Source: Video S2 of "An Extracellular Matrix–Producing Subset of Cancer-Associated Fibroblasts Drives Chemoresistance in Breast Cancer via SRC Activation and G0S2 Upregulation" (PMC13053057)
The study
The authors grow human triple-negative breast cancer cell lines in 3D collagen gels inside microfluidic tumor-on-chip devices, with or without fibroblasts isolated from patients' breast tumors, add chemotherapy drugs, and film the cells live.

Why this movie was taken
It is the drug-treated culture without fibroblasts, one of a set filmed with and without drug and with and without fibroblasts. Only MDA-MB-231 cancer cells are in the gel (type I collagen, 2.3 mg/mL), in medium with 2 µM doxorubicin. Single panel: transmitted light (grey) overlaid with two fluorescence channels. Red is CellTrace, a dye used to stain the cancer cells before loading; green is CellEvent Caspase-3/7, a reporter of apoptosis. Where both overlap, the overlay can look yellow or orange. 5× objective, 37 °C. The printed clock runs from 0 h to 72 h. The methods give one image every 30 min, but this file has 73 frames, which suggests about 1 h per frame. Scale bar 100 µm.

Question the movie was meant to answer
How do the cancer cells' appearance, red signal and green signal behave over 72 h in doxorubicin without fibroblasts, and when do any changes occur?

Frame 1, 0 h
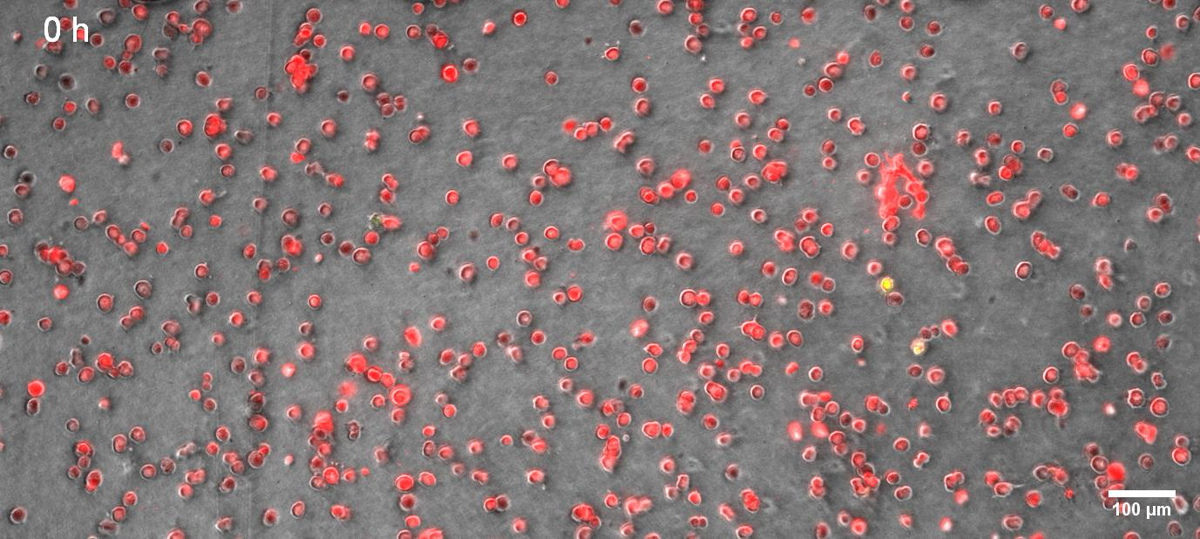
MDA-MB-231 cells, an invasive and mesenchymal-like breast cancer line, sit dispersed through a collagen I gel, where they would normally grip fibrils through integrins, elongate, crawl and divide. Here they face doxorubicin without fibroblasts that might protect them. The drug intercalates into DNA and traps topoisomerase II, causing double-strand breaks. From other work, cells may then arrest or die hours to days later, often through mitochondrial activation of caspases-3 and -7. Those caspases cut the CellEvent substrate, freeing a dye that binds DNA and lights up. CellTrace binds intracellular proteins, so division dilutes it and loss of cell contents can remove it; doxorubicin's own fluorescence could add to that channel.

At 0 h the population is largely intact and not yet apoptotic. Nearly all cells are round with smooth, refractile edges, single or in small groups, as expected soon after embedding, before adhesions mature. A few already extend short, thin protrusions into the matrix. Cells retain CellTrace, though unequally, probably reflecting uneven loading and depth in the gel. Only two cells clearly carry CellEvent signal along with CellTrace, plus perhaps a fainter one; they were probably damaged during handling, since drug-induced caspase activation usually takes longer.

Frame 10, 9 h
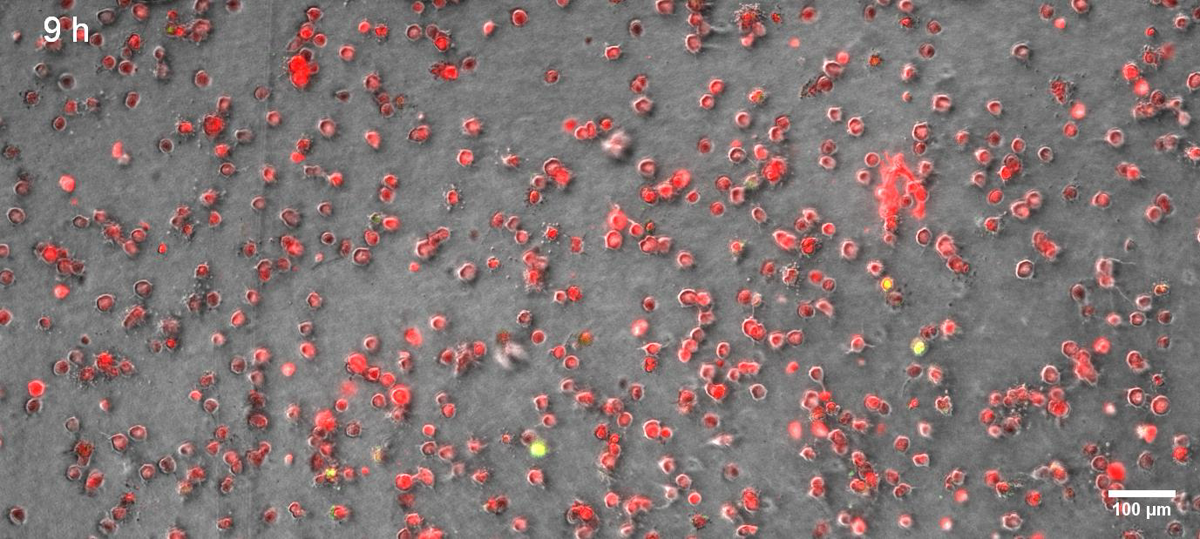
A growing minority of the cancer cells has begun to break down, while most stay round, smooth-edged and CellTrace-positive. From about 3–4 h, scattered cells turn ragged, shrink and become ringed by small particles, and by 9 h many more, singly and in clusters, look this way. This fits apoptotic blebbing, in which caspase-cleaved ROCK1 drives actomyosin contraction and the cell sheds membrane-bound fragments. Most of these cells stay in place.

CellEvent lags behind the shape change. One cell lights up by 2 h and brightens until about 4 h, and one of the cells already positive at 0 h also brightens. Weak signal then appears in several ragged cells from about 6–8 h, yet many fragmenting cells remain negative. Probably the freed dye needs time to accumulate on DNA, and doxorubicin may compete for those sites; caspase-independent death is also possible. Some intact cells extend thin protrusions, so adhesion continues. In the companion culture without drug, few cells fragment by 9 h and CellEvent barely changes, so embedding stress alone probably explains little of this early breakdown.

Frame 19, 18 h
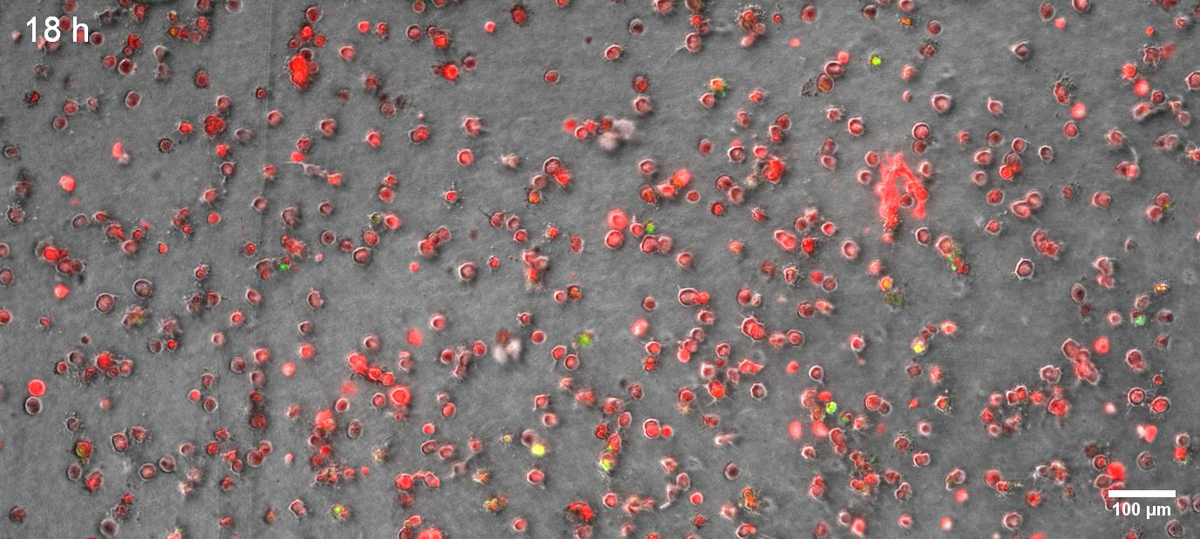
Apoptosis is now spreading through the MDA-MB-231 population one cell at a time: CellEvent-positive cells rise from a handful at 9 h to a scattered, still clear minority at 18 h (about 25 among nearly 500 cells), most of the gain coming after about 12 h. Several cells that were already ragged at 9 h shift over 12–16 h from mostly CellTrace to mostly CellEvent, which supports the earlier lag between blebbing and reporter signal. The shift is mainly a gain of CellEvent: their CellTrace falls little more than in cells without reporter, so most of the stained protein has not left when caspases become active.

CellEvent is not permanent: a cell that lights up near 14 h is duller by 16 h, and some of the earliest positives have faded. Any single frame therefore undercounts deaths. The staggered timing probably reflects differences in cell-cycle stage, damage and mitochondrial readiness to die. Most cells still stay round, CellTrace-positive and in place, with few protrusions and no obvious expansion by division.

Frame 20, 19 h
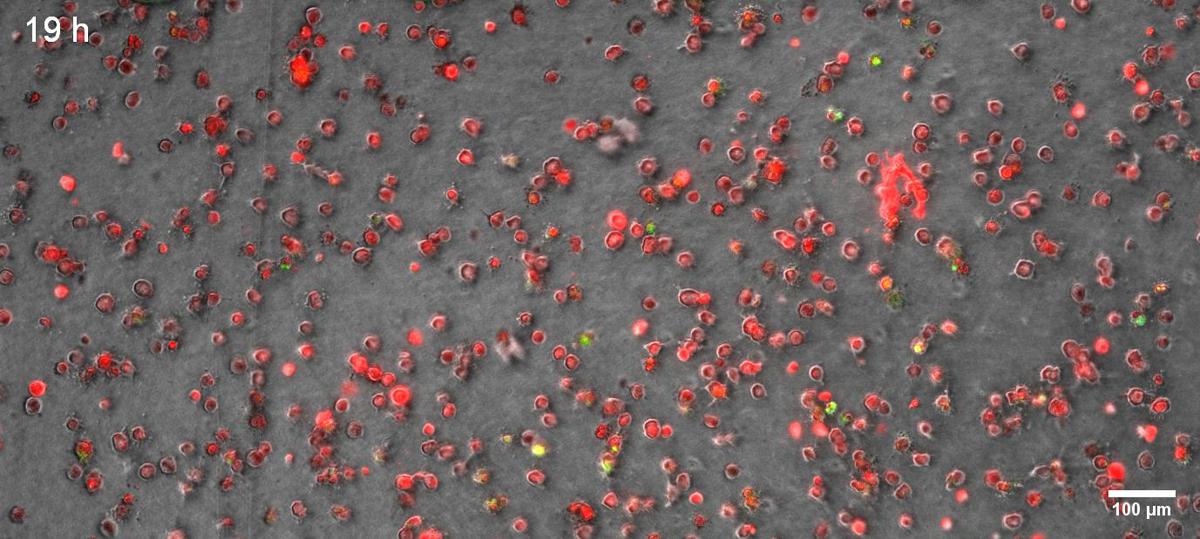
Apoptosis claims another cell within a single hour, while the rest of the population barely changes. Near the upper middle of the gel, an MDA-MB-231 cell that at 18 h was CellTrace-positive, CellEvent-negative and already shedding small particles has collapsed by 19 h into a smaller remnant. CellEvent now lights up bright on one side of it, with CellTrace left in a separate small body. Caspase-3/7 activation and fragmentation therefore probably came close together here, so the lag between raggedness and reporter signal varies between cells and can be short. The split suggests that DNA-bound reporter and stained protein ended up in different fragments.

Nearby, an older positive cell loses some of its CellEvent, again showing that the signal fades. Many ragged cells remain CellEvent-negative. Survivors are still active: one round cell becomes angular and extends a thin protrusion, probably gripping collagen, so doxorubicin has not yet abolished its cytoskeletal activity.

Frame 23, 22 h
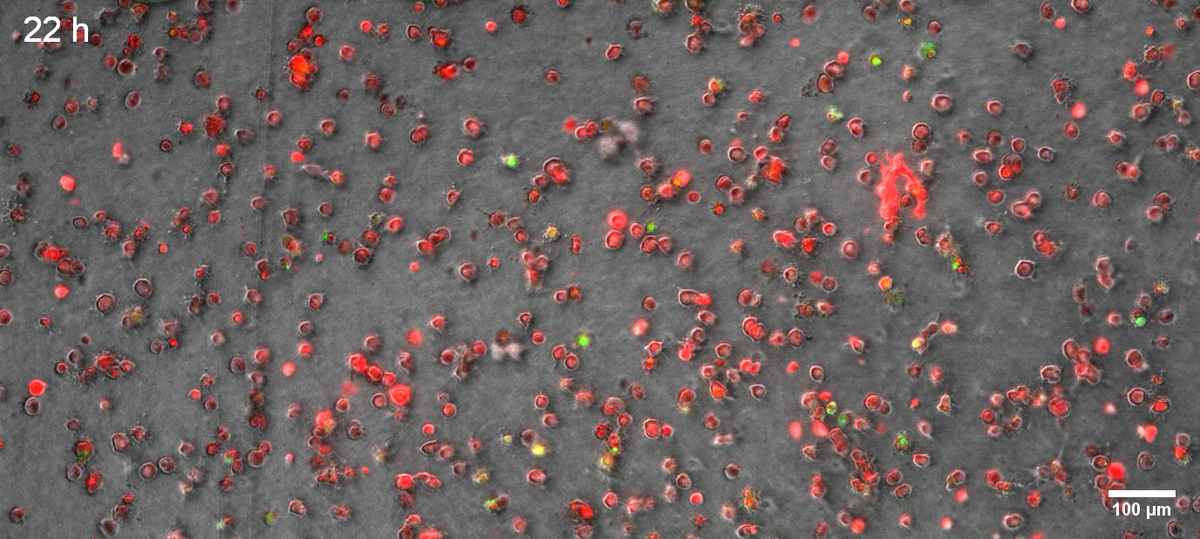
Apoptosis keeps advancing cell by cell, with late caspase reporting in cells that were already breaking down and new breakdown beginning in others. A ragged, CellTrace-poor cell in the upper centre turns strongly CellEvent-positive by 21 h, and an already positive cell below it brightens over the same hours. By 22 h two more ragged cells, near the top and in the lower right, also carry clear signal. Since these cells were already misshapen, the gain probably reflects continued substrate cleavage and dye build-up on DNA rather than the start of death.

The start is visible elsewhere: right of centre, a smooth, CellTrace-positive cell sprouts blebs by 20 h and is ringed by fragments at 21–22 h, yet shows no clear CellEvent signal. Disassembly there is fast and the reporter lags by at least two hours, unless caspase-3/7 is not driving it. A bright positive cell in the lower right fades meanwhile, so the positive count rises only slightly. Most cells remain round, CellTrace-positive and in place.

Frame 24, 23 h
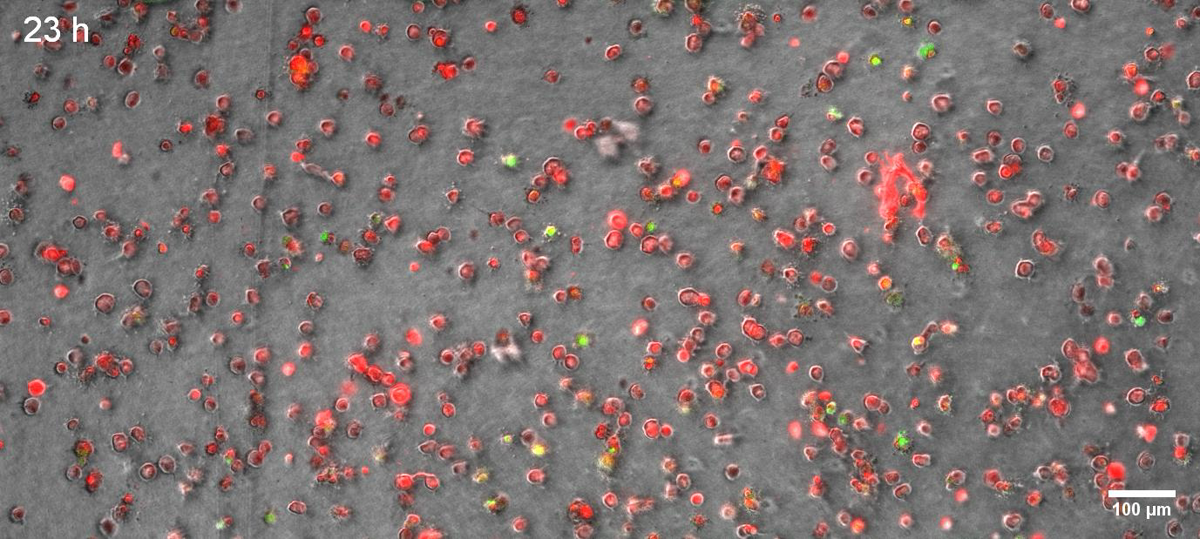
Caspase reporting advances by very few cells in this hour, so doxorubicin is still killing the population gradually rather than in a synchronous wave. Just left of centre, an MDA-MB-231 cell that was already small and ragged, with mixed CellTrace and weak CellEvent, becomes clearly CellEvent-bright by 23 h. An already positive, fragmented cell in the lower right also brightens. Both fit the earlier pattern of freed dye building up on DNA after disassembly has begun. Other ragged cells stay CellEvent-negative or weak, and the older positive cell below centre dims slightly.

Some CellTrace-positive cells are still changing shape: right of centre, an elongated cell becomes triangular with pointed corners, and members of a small cluster turn more angular. They are probably pulling on collagen through actomyosin and adhesions, although early apoptotic contraction cannot be excluded. Most other cells stay round and in place.

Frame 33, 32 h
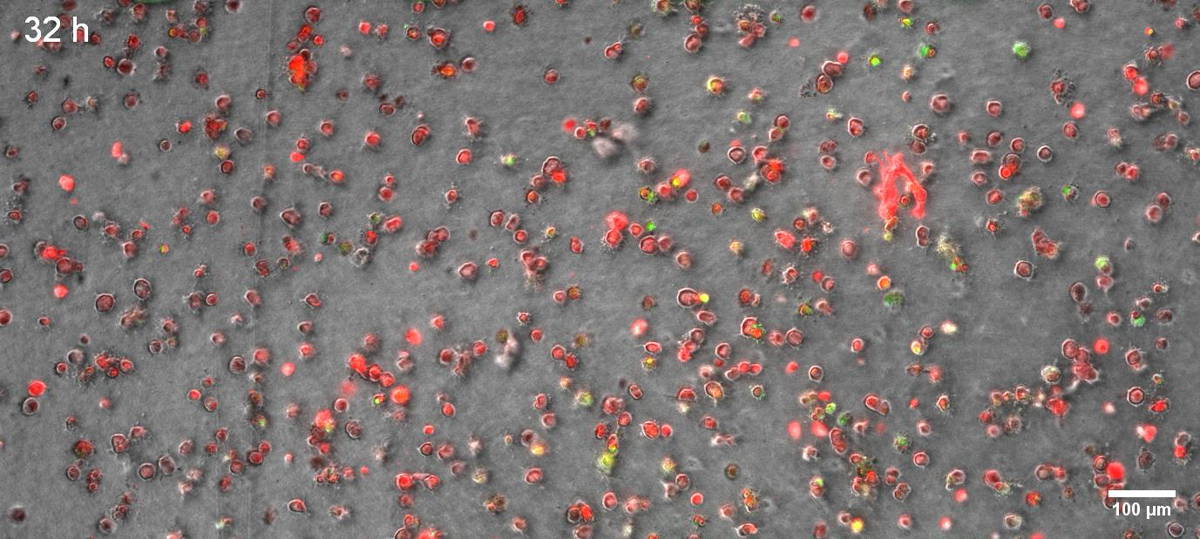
Doxorubicin keeps killing MDA-MB-231 cells asynchronously, and more ragged cells now carry CellEvent mixed with CellTrace. Clear positives rise by about two-fifths since 23 h, and the whole net gain lies in the right half of the gel. The rise would be steeper if older positives kept their signal: two near the centre that were bright at 23 h are clearly duller by 26–28 h.

One cell left of centre shows an unusually complete sequence. It is dark, ragged and weakly CellTrace-positive at 23–25 h, swells into a smooth round body and lights up at 26 h, is intensely CellEvent-positive throughout at 27–30 h, then collapses at 31 h into a pale remnant that is nearly signal-free by 32 h. Its CellTrace halves as it swells. Blebbing followed by ballooning and sudden loss fits secondary necrosis, the lytic end of apoptosis when dying cells are not engulfed (PMC5216131); doxorubicin can drive a similar lysis in this line through caspase-3 and gasdermin E (PMC8419174). Here no membrane marker shows the rupture, so it remains probable. Other positives fade over hours, probably by slower leakage or bleaching, so signal loss does not mean recovery.

A similar rounded cell is bright near the upper right at 32 h. Many other cells remain round, CellTrace-positive and in place, with no clear expansion by division.

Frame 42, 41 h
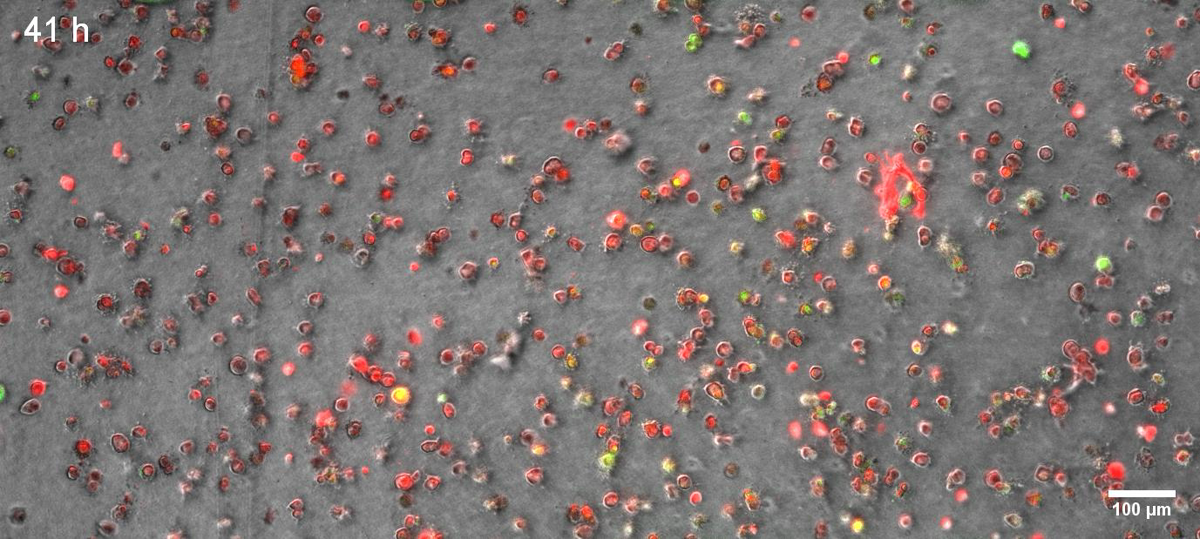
Doxorubicin is still killing cells one by one, and because signal is lost almost as fast as it is gained, the number of CellEvent-positive cells hardly changes and they remain a minority. Blebbing still starts afresh: just right of centre, a large cell that was smooth until about 36 h is ragged by 38 h and smaller, ringed by fragments, at 41 h, without strong CellEvent.

Reporter duration differs sharply between cells. A ragged cell near the centre pales, becomes a smooth, weakly CellEvent-positive body at 39–40 h and is dull by 41 h; another, left of centre, is positive at 34–37 h and loses its signal within an hour by 38 h. Neither visibly balloons as the earlier cell left of centre did, so abrupt reporter loss does not require obvious swelling; a failing membrane remains the likeliest reason. By contrast, the rounded upper-right cell brightens and holds its signal for nine hours, so rounding up does not predict imminent rupture. One CellTrace-bright cell in the lower left gains CellEvent from about 34 h yet keeps its CellTrace. Its membrane may still be intact, but CellTrace is bound to protein and could outlast a small leak.

Many other cells stay CellTrace-positive and in place, with no evident expansion.

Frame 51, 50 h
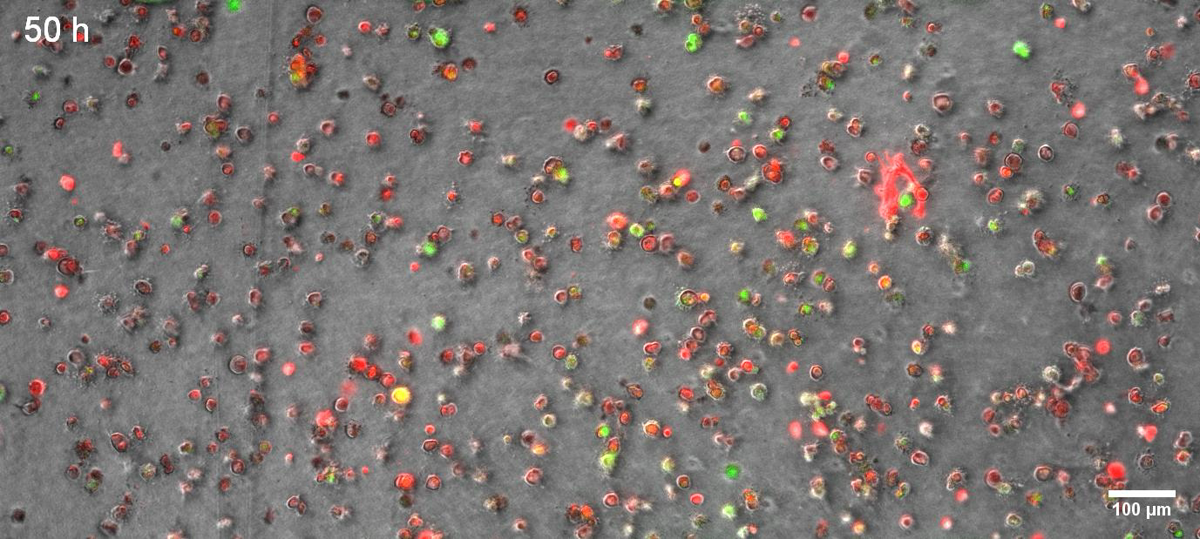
Caspase reporting has spread further over these nine hours. CellEvent gains now outpace losses by about three to one, and the left half of the gel, largely negative before, holds about twice as many positives, though they are still a minority. This fits delayed killing, as unrepaired DNA damage pushes more cells past the mitochondrial death threshold.

Below centre, a CellTrace-positive cell gains CellEvent at about 44 h and is bright by 46 h. Right of centre, a ragged cell gains signal mainly around its fragmented rim from about 46 h, suggesting that reporter-bound DNA has reached the blebs. Lower down, a dull, rounded body with little signal lights up between 48 and 50 h, so some apparently spent cells may be late reporters.

Losses continue: a right-hand cell bright at 41 h has lost about half its signal by 50 h. The upper-right cell still holds its signal, as does the double-positive lower-left cell. CellTrace is weaker in cells with and without CellEvent alike, and it dims about as much in the culture without drug, where few cells report caspase activity. Its decline is therefore not a measure of death here; bleaching or protein turnover probably contributes most.

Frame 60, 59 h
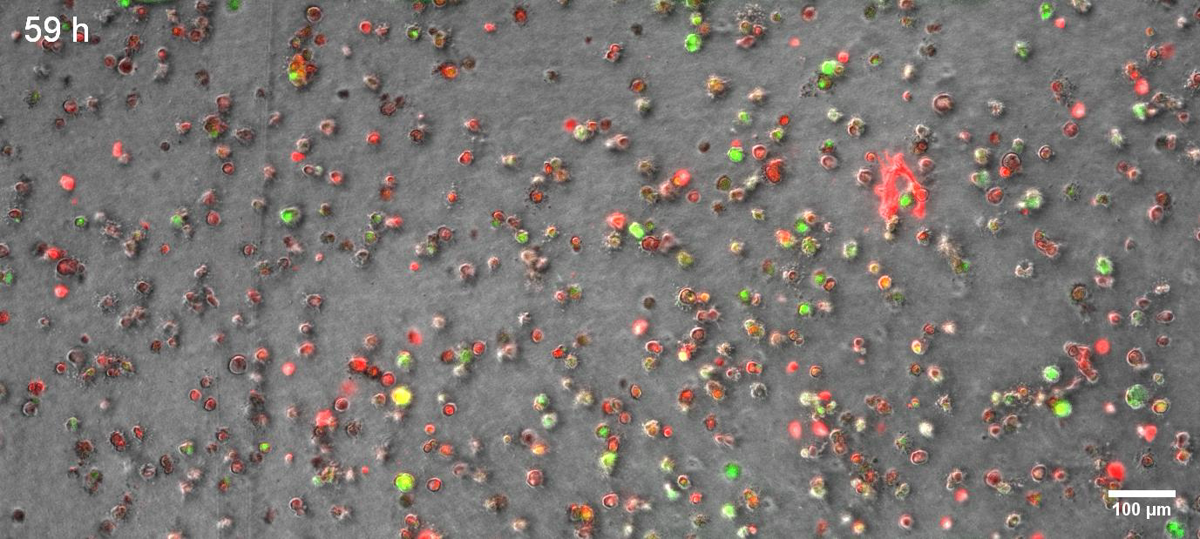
Doxorubicin-treated cells are still entering caspase-driven death faster than the reporter fades, with more than two new CellEvent positives for each one lost. The gains are clearest across the right half of the gel, both above and below, and several lower-right cells become bright between 54 and 59 h.

Left of centre, near the bottom, a large, round, CellTrace-bright cell is CellEvent-negative until 55 h, mixed by 56 h and CellEvent-dominated by 58 h, without obvious fragmentation first. Thus blebbing does not always precede the reporter, and apparently intact cells can still be close to death.

Two ragged or pale cells in the lower half swell and brighten at 51–54 h, then dim over the next few hours, again fitting secondary necrosis. The long-lasting upper-right cell also fades from about 53 h, after more than 20 h of signal, so its membrane probably failed late. A right-hand cell that had lost half its signal by 50 h brightens again while a neighbouring cell presses against it, so signal at one place can also return when another cell begins to report. The lower-left double-positive cell remains bright, its balance shifting slightly toward CellEvent.

Many cells remain round and CellEvent-negative with weak CellTrace; absence of reporter alone does not show that they are alive.

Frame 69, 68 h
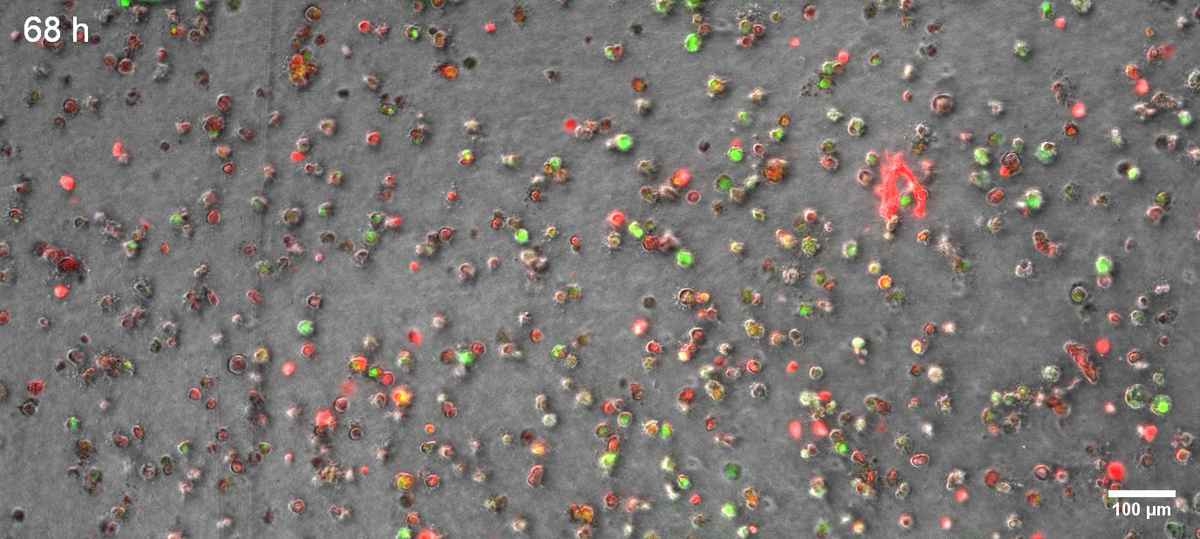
Doxorubicin-treated cells are still entering caspase-driven death, and new CellEvent positives still outnumber losses by about two to one, so the positive population grows by roughly a quarter since 59 h. Most of that growth comes after about 63 h, following several hours of near balance. New positives appear among the ragged cells near the centre from about 65 h, and others in the left half and at the far right by 68 h.

Secondary necrosis remains abrupt in some cells. Below and left of the large spread CellTrace-bright structure, a small rounded cell with little CellEvent at 62 h is a swollen, intensely positive body at 64–65 h and a pale remnant by 66 h. A bright lower-right cell likewise loses its reporter between 63 and 64 h.

The lower-left double-positive cell and the round cell below it instead lose CellEvent over several hours while keeping CellTrace. CellTrace is covalently bound to protein, whereas the reporter dye is not, so it probably escapes or bleaches first.

